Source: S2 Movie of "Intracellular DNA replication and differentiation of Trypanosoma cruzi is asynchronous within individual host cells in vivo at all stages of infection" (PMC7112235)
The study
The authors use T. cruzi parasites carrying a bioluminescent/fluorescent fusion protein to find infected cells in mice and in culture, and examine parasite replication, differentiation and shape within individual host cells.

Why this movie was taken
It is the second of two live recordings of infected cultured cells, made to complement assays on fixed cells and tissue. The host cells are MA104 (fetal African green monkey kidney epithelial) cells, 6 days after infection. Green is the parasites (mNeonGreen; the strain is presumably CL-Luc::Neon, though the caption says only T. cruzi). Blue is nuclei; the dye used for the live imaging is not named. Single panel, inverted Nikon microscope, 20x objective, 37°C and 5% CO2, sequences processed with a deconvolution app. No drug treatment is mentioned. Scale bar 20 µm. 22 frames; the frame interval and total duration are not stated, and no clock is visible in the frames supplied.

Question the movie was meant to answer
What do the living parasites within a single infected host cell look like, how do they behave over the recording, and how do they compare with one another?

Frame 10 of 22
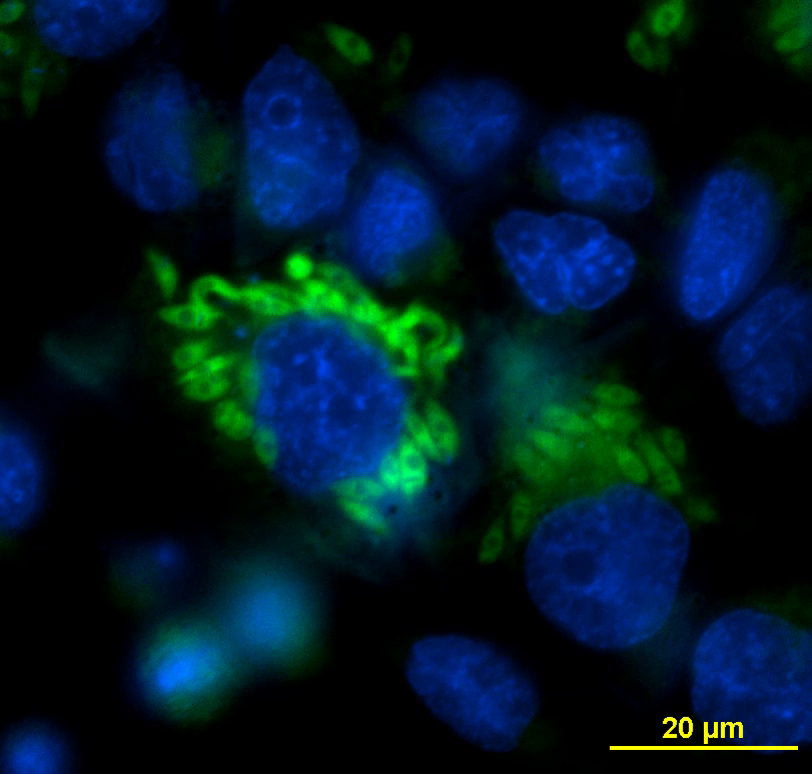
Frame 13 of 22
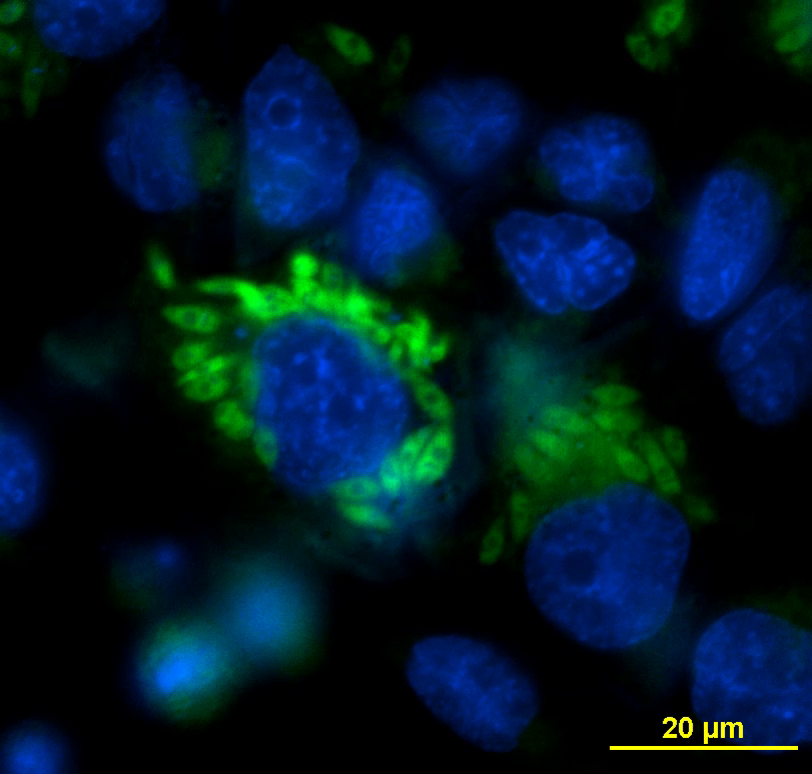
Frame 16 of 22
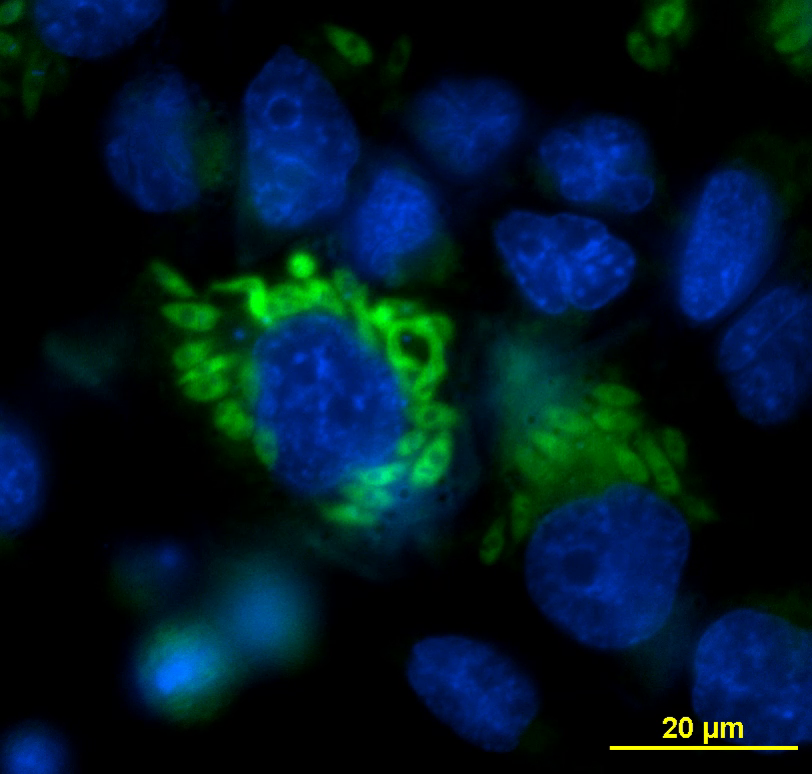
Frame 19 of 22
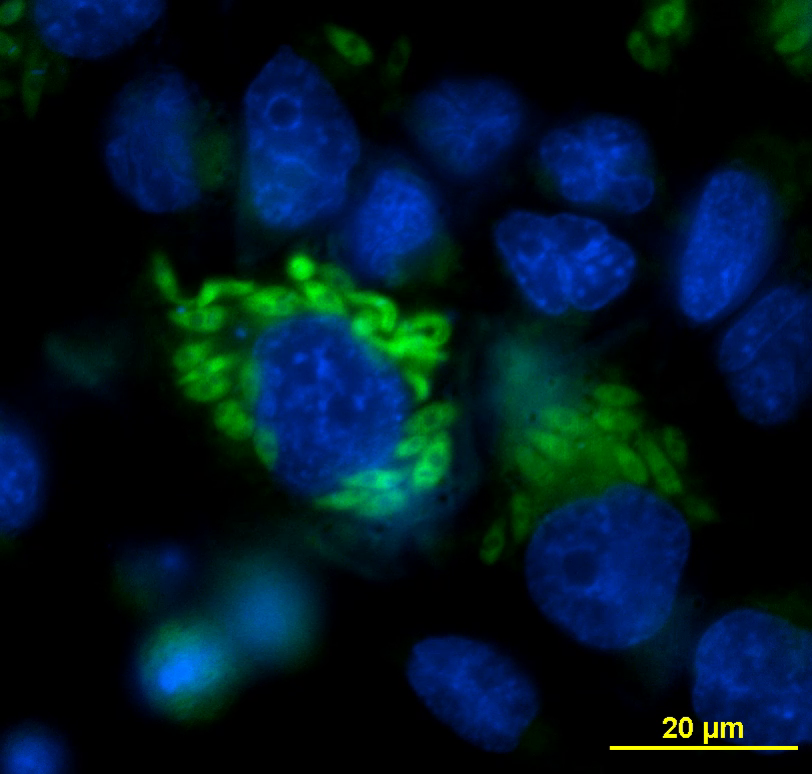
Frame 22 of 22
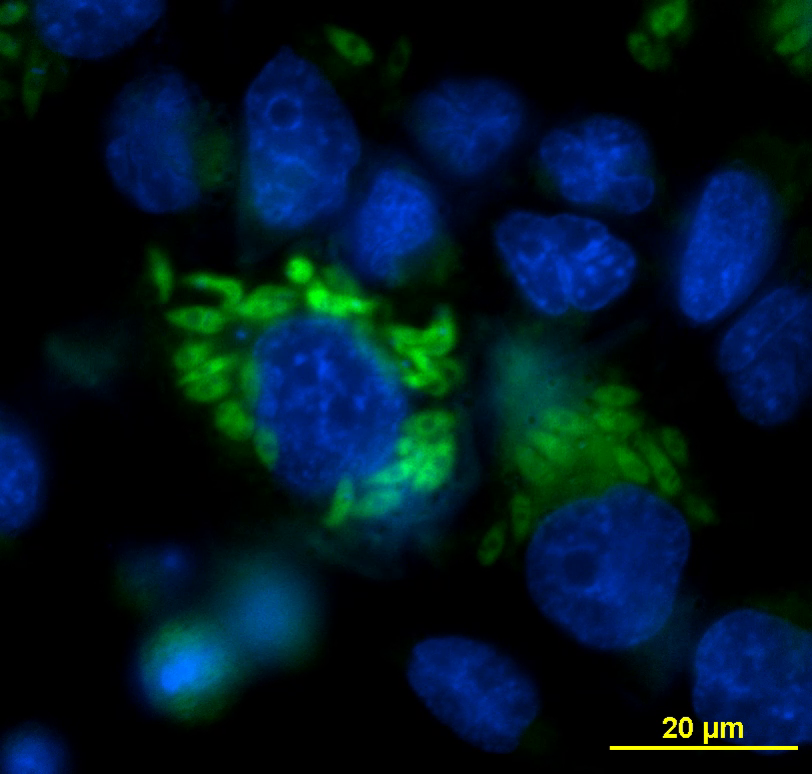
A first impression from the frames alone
A still ovoid group loosens after a slender parasite pushes in, and does not return to its earlier arrangement. Seen: the brightest pair holds position in frames 1-11. At 12-13 a slender body is packed against or between the pair. The group then loosens (15-16), bodies line up along the nuclear edge (17-19), and the spindle-shaped parasite beneath the nucleus swings upright and outward (20-22). The original arrangement is not regained, whereas the upper tangle keeps opening and closing. Inference: a beating parasite may unjam packed, non-swimming neighbours, and the disturbance may pass along the nuclear edge. If so, a few early differentiators could mix or disperse amastigotes before exit. Alternatives are that the ovoid cells gain motility themselves, or that the host cytoplasm shifts locally.

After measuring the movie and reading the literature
A squirming parasite may shove neighbours inside a cell
In one infected cell, a slender moving parasite slid in between rounded parasites and, in those same frames, one of them jumped and turned into a lasting new position; whether it was pushed is not proven, and another parasite nearby was already moving by itself.

Three limits come first. This is one cell and one insertion event with no frame interval. The tests that would show cause (3D tracking, non-motile cells, motility mutants) cannot be run here. And the direction test I could run did not support simple pushing: large steps point away from the slender parasite in 3 of 4 cases for B and 5 of 9 for A.

What is seen: at the right flank of the central cell sit a large bright ovoid parasite (B), a small partner (C), an outer ovoid (A), a dimmer one (D) and a spindle (E) beneath the nucleus. A slender parasite leaves the upper tangle, lies by A and B from frames 4-5, and is wedged between B and C at frames 12-14. B shifts 1.6 and 1.8 µm in those frames, turns about 40 degrees, and stays there. B's large steps fall in contact frames, 4 of 10, and never outside them, 0 of 11 (p = 0.048, the floor of the test); for A it is 7 of 8 against 3 of 13 (p = 0.095). Contact was marked by eye, not blind. Eight of eight ovoids on the opposite flank stay within 0.62 µm, and drift is negligible.

What is wrong in the first reading: the group was not still in frames 1-11. B moved 1.2 µm at frames 4-5 and A 3.5 µm by frame 7. The spindle swung 41 degrees at frames 3-4, before B was displaced and about 14 µm from the slender form. So a disturbance passed along the nuclear edge to the spindle is not supported; the spindle is probably motile itself. B is labelled epimastigote-like by the authors, so even B may not be a passive amastigote.

In the companion movie, three ovoids lie beside a slender body with only 5 of 63 large steps; one, of 1.66 µm, occurs beside a slender body in the last frame. Contact usually does little.

A host granule by the group moves with it while one below does not, against bulk flow.

The paper uses the movie to show coexisting forms. S5 Fig pictures the rearrangement with the same two parasites labelled, without comment found. The nearest opened paper, PMC8262949, reports intense trypomastigote movement in host cells and its part in egress; amastigote flagella beat (PMC10128032). What is left as new is small: one neighbour lastingly shifted and turned as a motile form wedged beside it, cause untested.

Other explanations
1) The ovoid or spindle bodies move themselves. For: E swings unprompted; the authors label B 'e', epimastigote-like; A makes large steps outside contact; amastigote flagella beat (PMC10128032). Against, for B: 0 of 11 large steps outside contact. About 0.3 for B, 0.4 for A, 0.75 for E.
2) Local host cytoplasm shift. For: a host granule touching the group appears to move about 2 µm, (390,499) to (391,517). Against: the one just below, (379,531), ends at (379,529); left flank still; one near (435,492) shifts <1 µm (granule identity inferred). About 0.07.
3) Bodies sliding over one another in projection (20x widefield, deconvolved), without force. B's nuclear hole and stripes stay in focus and B itself turns 40 degrees, so B really moves; C/S identity could be affected. About 0.03.
4) Drift, splice, bleaching: excluded.

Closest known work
Nearest: PMC8262949 (opened, passages). Its Video S1 shows 'intense movement of trypomastigotes inside the host cell' before egress, and it proposes their torsion helps rupture the membrane. Same: motile forms moving and exerting force inside an intact cell. Left as new: one ovoid neighbour shifting and turning as a slender form wedges beside it.
PMC10128032 (opened, passages): amastigote flagellum beats, 0.69 Hz. Supports rival 1; no pushing by other forms.
PMC10470501 (opened, passages): amastigote flagellum could in theory power cell movement, 'although that has not been reported yet'.
PMC7112235: source, opened.
PMC3499580: abstract opening only; trypanosomes moving in crowded blood.
Seven searches gave no paper on motile T. cruzi displacing neighbours inside a cell; open-access titles and abstracts only.

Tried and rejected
Drift, repeated frames, bleaching. Wave from the pair to the spindle: the spindle moves first. Simple pushing away from S as a general rule: direction near chance. Bulk cytoplasm flow. Host nuclear-edge deformation: edge finding unstable, no conclusion. Earlier S1 Movie hole tracking understated P's last step (0.83 µm) and lost the 'dividing top right' cell; replaced for P, Q, R by template matching (1.66 µm). That cell's track was discarded.

